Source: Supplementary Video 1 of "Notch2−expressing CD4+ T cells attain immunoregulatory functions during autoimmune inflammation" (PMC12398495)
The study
The authors study CD4+ T cells isolated from the inflamed spinal cords of mice with experimental autoimmune encephalomyelitis (EAE), a model of multiple sclerosis. They ask what a subset carrying the receptor Notch2 and low levels of Foxp3 (CD4+Notch2+Foxp3lo) does, including in relation to regulatory T (Treg) cells.

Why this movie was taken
It belongs to the coculture experiments. Sorted mouse Treg cells and CD4+Notch2+Foxp3lo T cells were labelled and mixed 3:1 (Treg:Notch2 cells) in glass-bottom dishes coated with anti-CD3ε and anti-CD28 antibodies, then after 1 day filmed live by confocal microscopy with temperature, CO2 and humidity controlled. The frames show green and red cells, with some yellow signal; the available text does not say which colour is which cell type, nor what the white and orange arrows mark. The layout is 20 small panels (4 rows of 5), each with its own clock. Most clocks start at zero; they end at different times, from about 54 min to 8 h, apparently in h:min:s. No scale bar is visible.

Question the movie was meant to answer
How do the two cell types behave relative to each other when cultured together?

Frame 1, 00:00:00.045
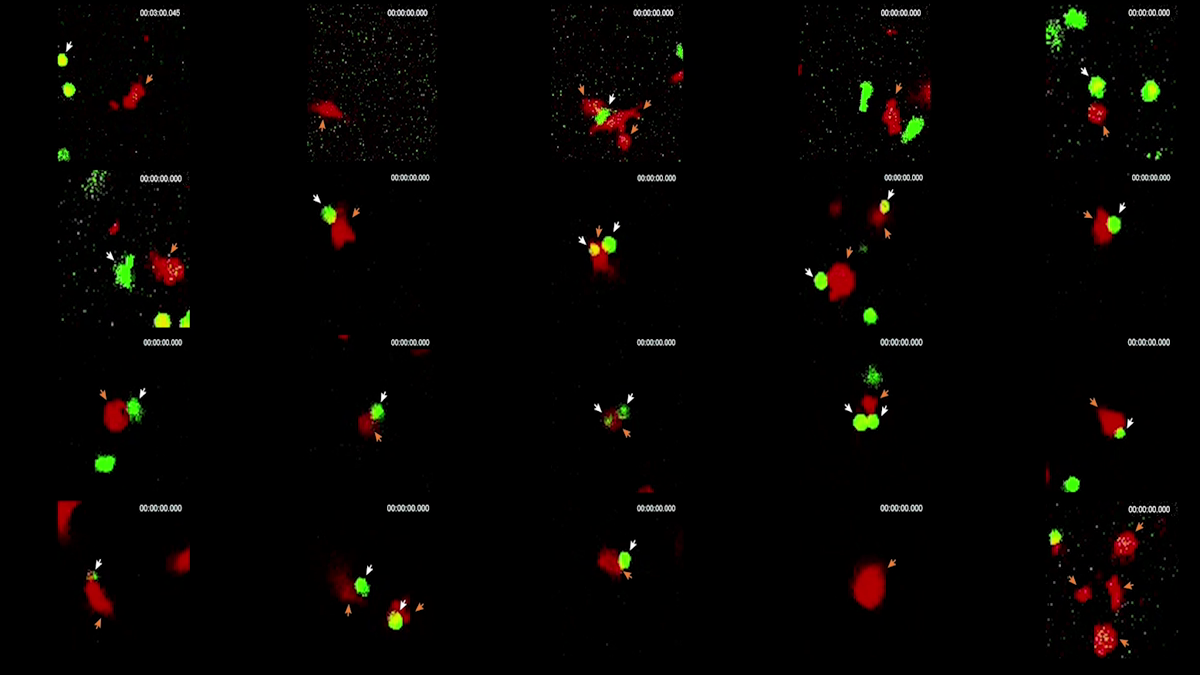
Two CD4+ T-cell populations from EAE-inflamed spinal cord share a dish here. Treg cells, which normally express high Foxp3, restrain other T cells through molecules such as CTLA-4, IL-2 consumption and suppressive cytokines. Notch2 is a contact-dependent receptor, so the Notch2+Foxp3lo cells could plausibly signal or act through touching membranes. The anti-CD3ε/CD28 coating engages the TCR and CD28 without antigen-presenting cells, so both populations should be activated and can meet directly. The movie tests whether they ignore, adhere to, exchange material with, damage or internalise one another.

At the start, many cells are already paired, as expected after a day together. Smaller, mostly round white-arrowed cells press against larger, often elongated or irregular orange-arrowed cells, some of which contact two partners. One large cell has a small dark indentation where it meets its neighbour, perhaps a deformed contact zone. Other cells are apart or alone. Which population is Treg cannot be assigned from the frame.

Some small cells carry both labels, including ones with no visible partner. This could reflect earlier membrane or dye transfer, uptake, or spectral bleed-through, and in contacting pairs also optical overlap, so it does not yet establish engulfment. The panels are probably selected examples, so they cannot show how common contact is.

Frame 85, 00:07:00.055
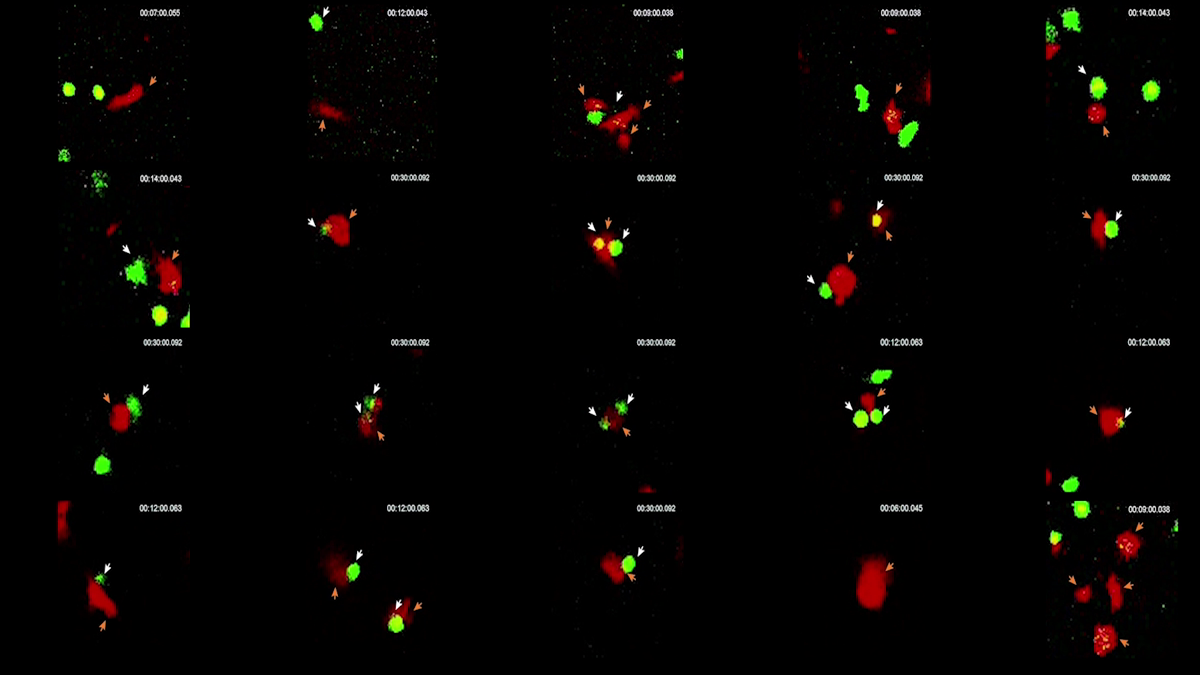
The two populations are holding sustained contacts rather than colliding and moving on. Several small cells stay attached to the same large partner for 12 to 30 min by their panel clocks, which suggests adhesion, probably integrin-based and perhaps synapse-like. New encounters also form, though not all hold: in one panel an irregular small cell reaches toward a large cell, touches it at about 5 to 7 min and draws back within a minute or two. In another, a large cell elongates toward a small cell that is migrating to it, while a second small cell stays still nearby, consistent with active, actin-driven motility.

Some attached small cells change. One shifts from a bright round body to a small, speckled, partly double-labelled remnant against its partner by 30 min, but brightens and dims on the way. In another, a second small body appears beside the first by 9 min, and by 30 min both are dim and overlap the large cell. Membrane exchange, damage or early uptake could explain this, as could cells moving out of the focal plane. Other pairs are unchanged, so contact alone does not quickly cause loss, and complete internalisation is not yet shown.

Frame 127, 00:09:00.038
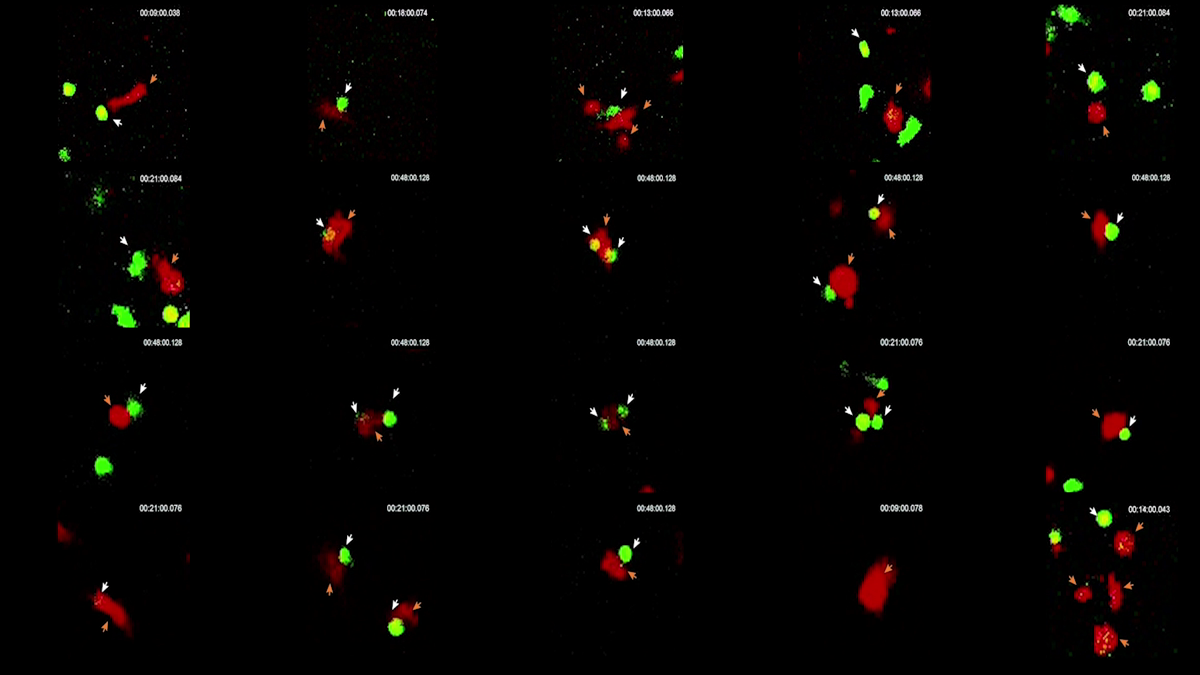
The small cells are actively seeking or finding large partners and then staying on them. In one panel a lone small cell crosses several cell diameters between about 12 and 17 min and docks on a large cell, a pace consistent with amoeboid T-cell crawling. In another, a large cell's end meets a small cell at about 8 min. Many older pairs remain joined at 48 min, so contact can be long-lived without visible loss.

Fates now diverge. Between three large cells, a compact small cell becomes dim and speckled by 13 min, and another at a large cell's tip fades almost completely by 21 min. A double-labelled remnant lies within its partner's outline from 33 to 45 min, then looks speckled near the edge. Damage, membrane nibbling or uptake would fit, but these flat images cannot separate inside from above.

One caution: of the two small bodies I described as dim at 30 min, one is again bright, round and outside, so its dimming was probably focal and not uptake.

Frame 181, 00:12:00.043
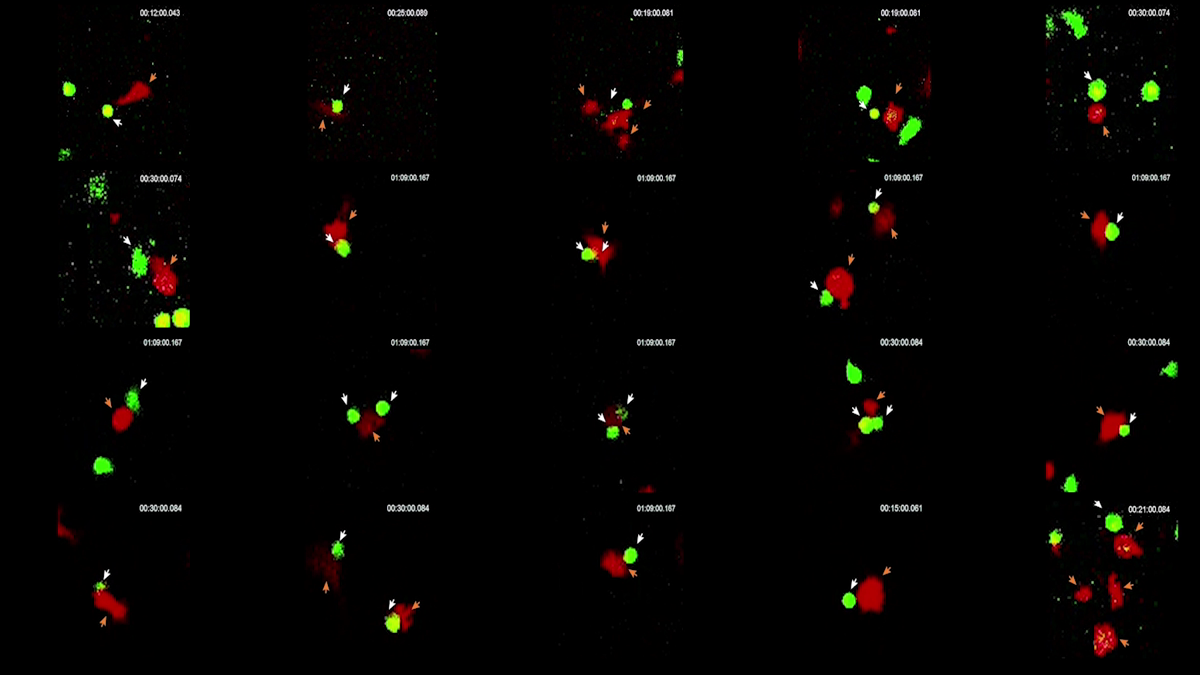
The small cells are mostly surviving these contacts, and several that looked damaged are intact. The double-labelled body inside its partner's outline at 48 min slides to the edge by about 57 min and sits mostly outside, bright and round, by 1 h 09 min. A speckled cell on another large partner is also compact and bright again by then, and the dim cell among three large cells has recovered by 19 min. The body that had faded at a large cell's tip is partly visible again at 30 min. My reading of these as diverging fates was therefore premature: they probably crawled over or under their partners, through the focal plane, although transient entry and release remains possible for the first.

Recruitment continues. One small cell migrates past a neighbour to reach a large cell's side by 19 min, and another appears at about 12 min and closes on its partner by 15 min. Most other pairs stay joined, so adhesion is still the best-supported behaviour.

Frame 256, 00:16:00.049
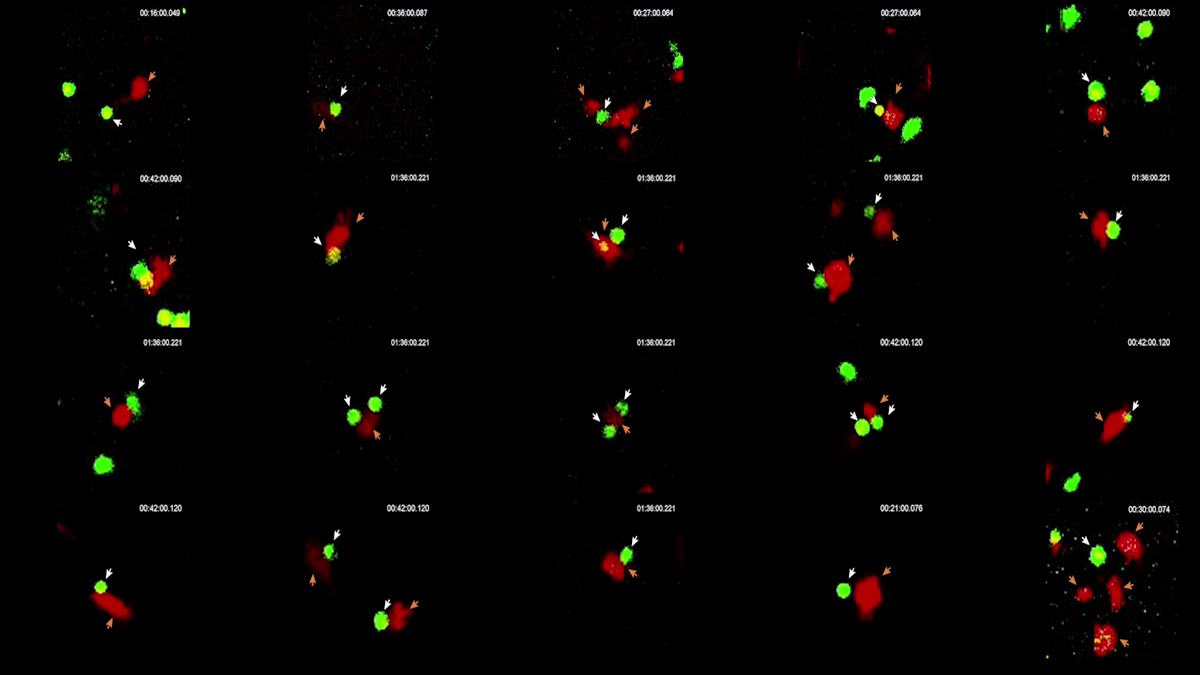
The two populations keep engaging, but individual contacts can now be seen to be regulated: some deepen while others fail. The irregular small cell, which had only brushed its large partner for half an hour, commits at about 38 to 42 min and spreads a broad mixed-label zone against it. A lone small cell migrates away from one large cell and into the space among three by 30 min, and another pushes in between large cells by 22 min and stays there. In contrast, the large cell that had stretched toward a small one pulls its process back by 16 min, leaving a gap, so approach does not guarantee adhesion.

The strongest candidate for loss is a small cell that shrinks from a compact body at about 30 min to a small double-labelled one on its partner's edge by 33 min, and is still small at 42 min. Fragmentation, nibbling or partial uptake could explain this, as could burial beneath the partner. At 1 h 36 min, a double-labelled body again lies within a large cell's outline while a second small cell sits outside.

One double-labelled small cell loses most of its mixed signal by 42 min as it shifts to its partner's side, so double labelling can be optical and not lasting transfer.

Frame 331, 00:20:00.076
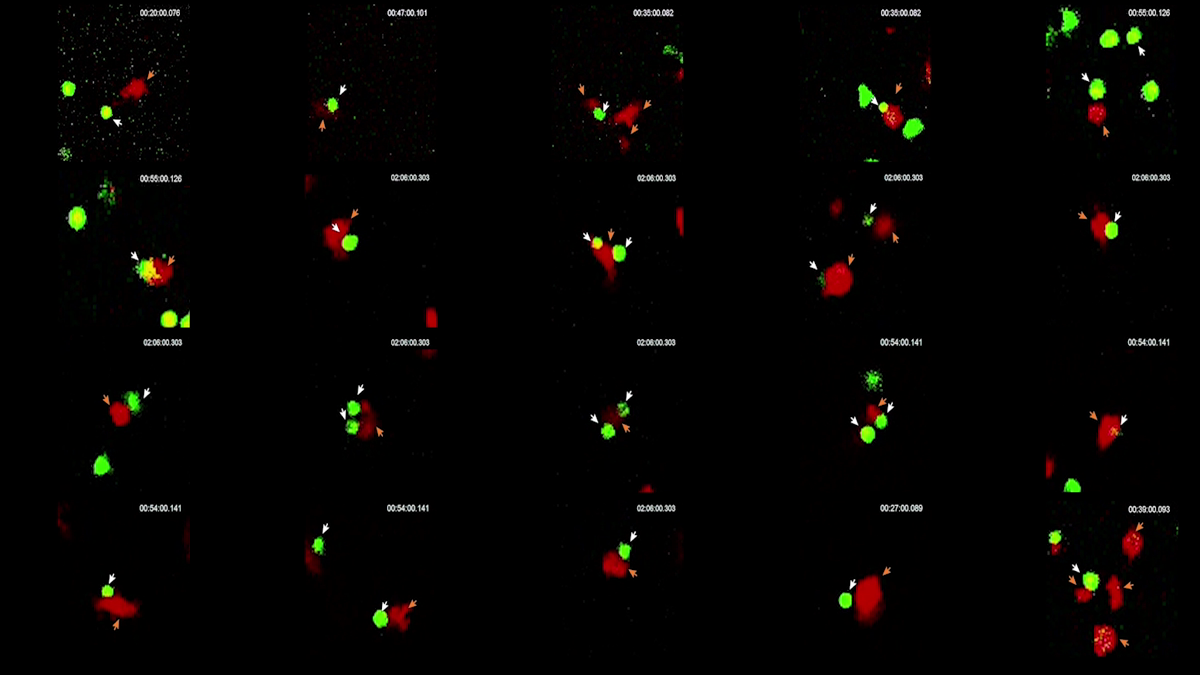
Most small cells are surviving deep contact, and the contact is dynamic, with cells slipping around or over their partners while staying attached. One at a large cell's tip turns mixed and speckled around 1 h 51 min but is bright, round and beside its partner by 2 h 06 min. The double-labelled body that lay inside a partner's outline at 1 h 36 min is now compact at its edge. This favours crawling over or under the partner, though brief entry and release remains possible. Elsewhere, two small cells that flanked a large cell now sit on the same side, suggesting that they move without detaching.

The small cell that reached the space among three large cells docks on one by 39 min, completing its approach.

The candidate for loss fluctuates rather than dwindling steadily: it is a compact, bright body at its partner's edge at 45 min, then drops to a few mixed specks from 48 to 54 min. Such a recovery makes movement out of focus more likely, although fragmentation, nibbling or uptake after 48 min remains possible. Two other attached cells are dim at 2 h 06 min, too recently to call damage.

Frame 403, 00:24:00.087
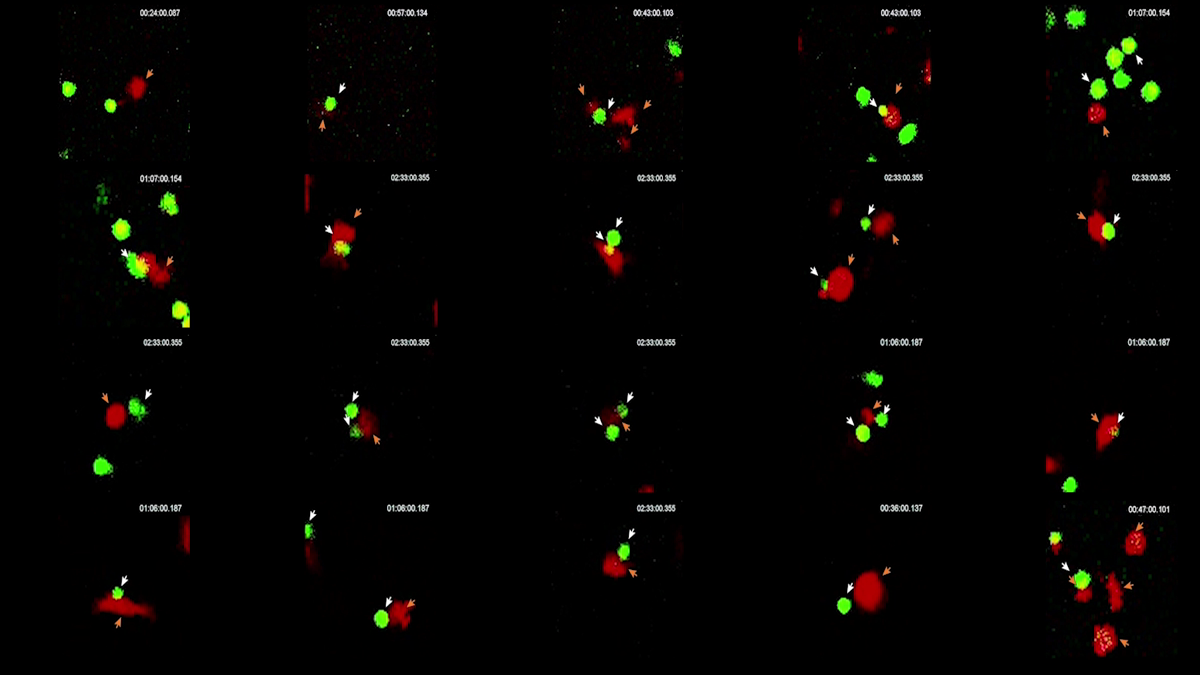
Contacts stay dynamic, and the small cells mostly survive them. One of two small cells on a shared partner slips over or under it, turning dim and mixed by about 2 h 18 min, then is compact and outside again by 2 h 24 min. Its neighbour only becomes faint by 2 h 33 min. Such quick reversal fits crawling through the focal plane, not digestion. Of the two attached cells that were dim at 2 h 06 min, one is compact again and the other partly brighter, which weakens damage.

The large cells also reshape: one flattens and spreads against its small partner by 1 h 06 min, and another now extends around a small cell that turns mixed and speckled at 2 h 33 min. This could be early wrapping, or overlap. The irregular small cell repeatedly changes shape while its mixed-label interface persists. That interface grows and shrinks from minute to minute, which suits overlapping membranes, though local membrane exchange is possible.

The candidate for loss is only a few specks until 1 h but a brighter, small mixed body at its partner's edge at 1 h 03 to 1 h 06 min, so burial or partial shielding is at least as likely as destruction.

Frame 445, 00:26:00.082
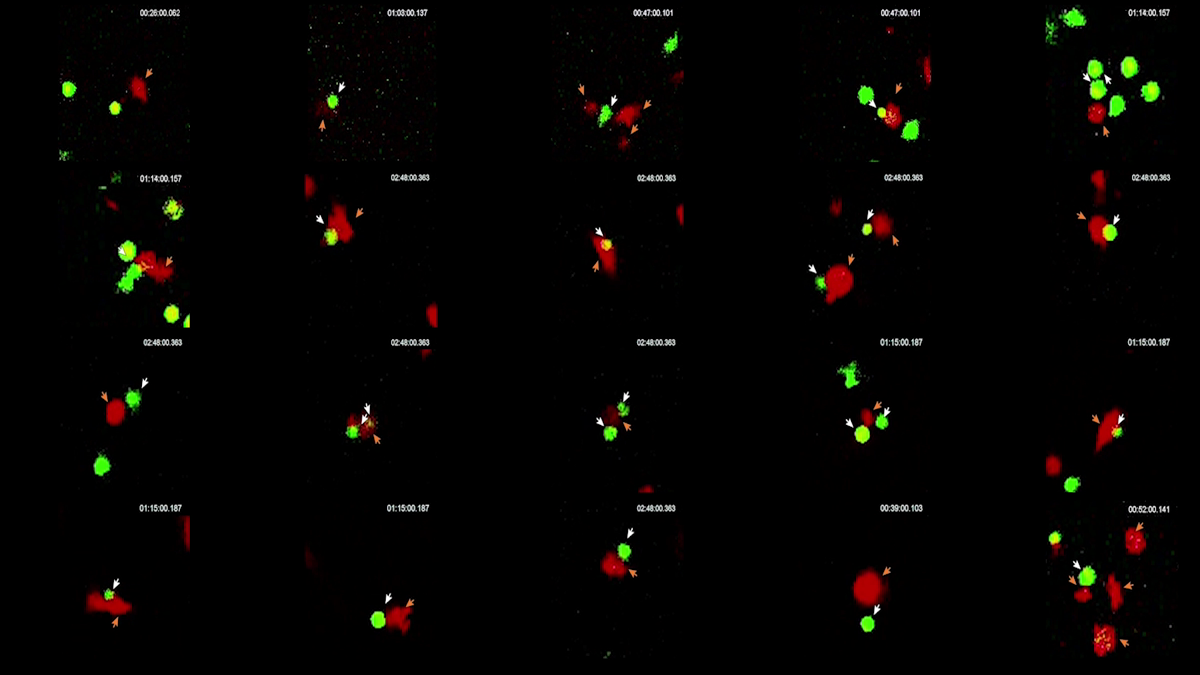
Contacts are separating into release, deep overlap and reattachment. On one elongated partner that held two small cells, one detaches, lies clear of it by 2 h 42 min and leaves the panel, so adhesion lasting hours can still end. The other remains compact and mixed-label within the partner's outline at 2 h 48 min. The large cell that seemed to wrap its neighbour did not trap it: that small cell is compact and outside from 2 h 36 to 2 h 42 min, then overlaps the edge again.

The earlier candidate for loss keeps brightening: by 1 h 15 min it is a small, mostly single-label body at the partner's edge, which favours burial or partial shielding over completed destruction.

A new candidate appears where two small cells share a partner. The fainter one becomes mixed specks over it by 2 h 39 min and stays so for 9 min. Partial uptake, fragmentation or membrane transfer is possible, but so is burial, as its dimmed companion shows how easily signal varies.

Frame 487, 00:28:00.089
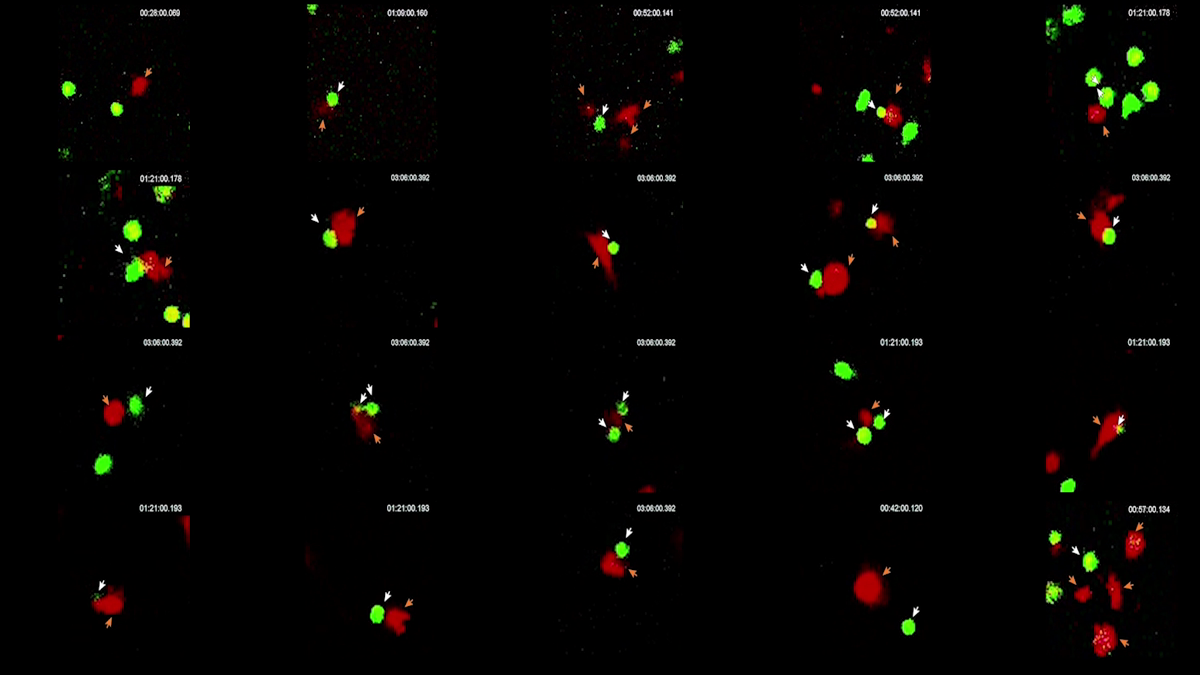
The small cells are still moving in and out of deep contact, mostly intact, and some let go. One nearly vanishes into a few mixed specks over its large partner at 2 h 51 min, is compact beside it by 2 h 57 min, dips again, and is back outside by 3 h 03 min. The compact cell held inside an elongated partner's outline is also outside by 3 h 06 min. Shuttling within minutes fits crawling over or under the partner better than digestion.

Contacts also end: one small cell moves well clear of a round large cell by 42 min, and another separates from its partner by 57 min.

Possible loss remains. Two attached cells shrink to traces by 1 h 21 min: one becomes mixed specks on an elongated partner, while the other fades as its spread partner rounds up. Where two small cells share a partner, both overlap it at 2 h 51 min, then one is compact and the other a small mixed remnant. Nibbling, partial uptake or burial could explain these.

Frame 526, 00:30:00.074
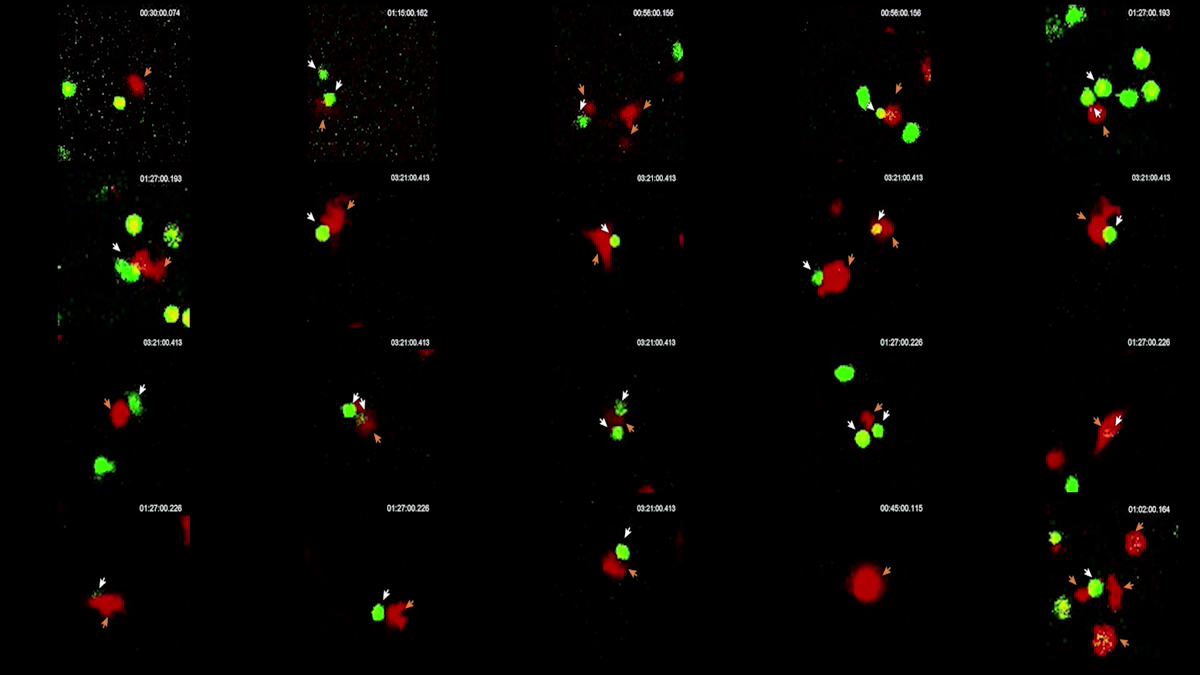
The small cells are trading contacts as well as keeping them, which points to active search and reversible adhesion. One that lay apart at 57 min migrates between two large cells and touches them by 1 h 02 min. Another leaves its place between large cells and sits beside the smaller one by 56 min. A newcomer arrives at about 12 min past the hour and closes on an already paired small cell by 1 h 15 min. In a crowded panel, another newcomer that had been jostling a paired small cell works its way in until both rest side by side on the same large cell by 1 h 24 min, so an occupied partner can take a second contact. The cell that released its round partner at 42 min has left the panel by 45 min.

Deep overlap continues. Where two small cells share a partner, both become mixed specks over it from about 3 h 12 to 3 h 18 min, then one is compact outside at 3 h 21 min, so again it survived. Its companion stays speckled over the partner, as does the remnant on an elongated large cell at 1 h 27 min. These persistent remnants keep partial uptake, nibbling or transfer plausible, but the companion's recovery shows that burial out of focus can look the same.

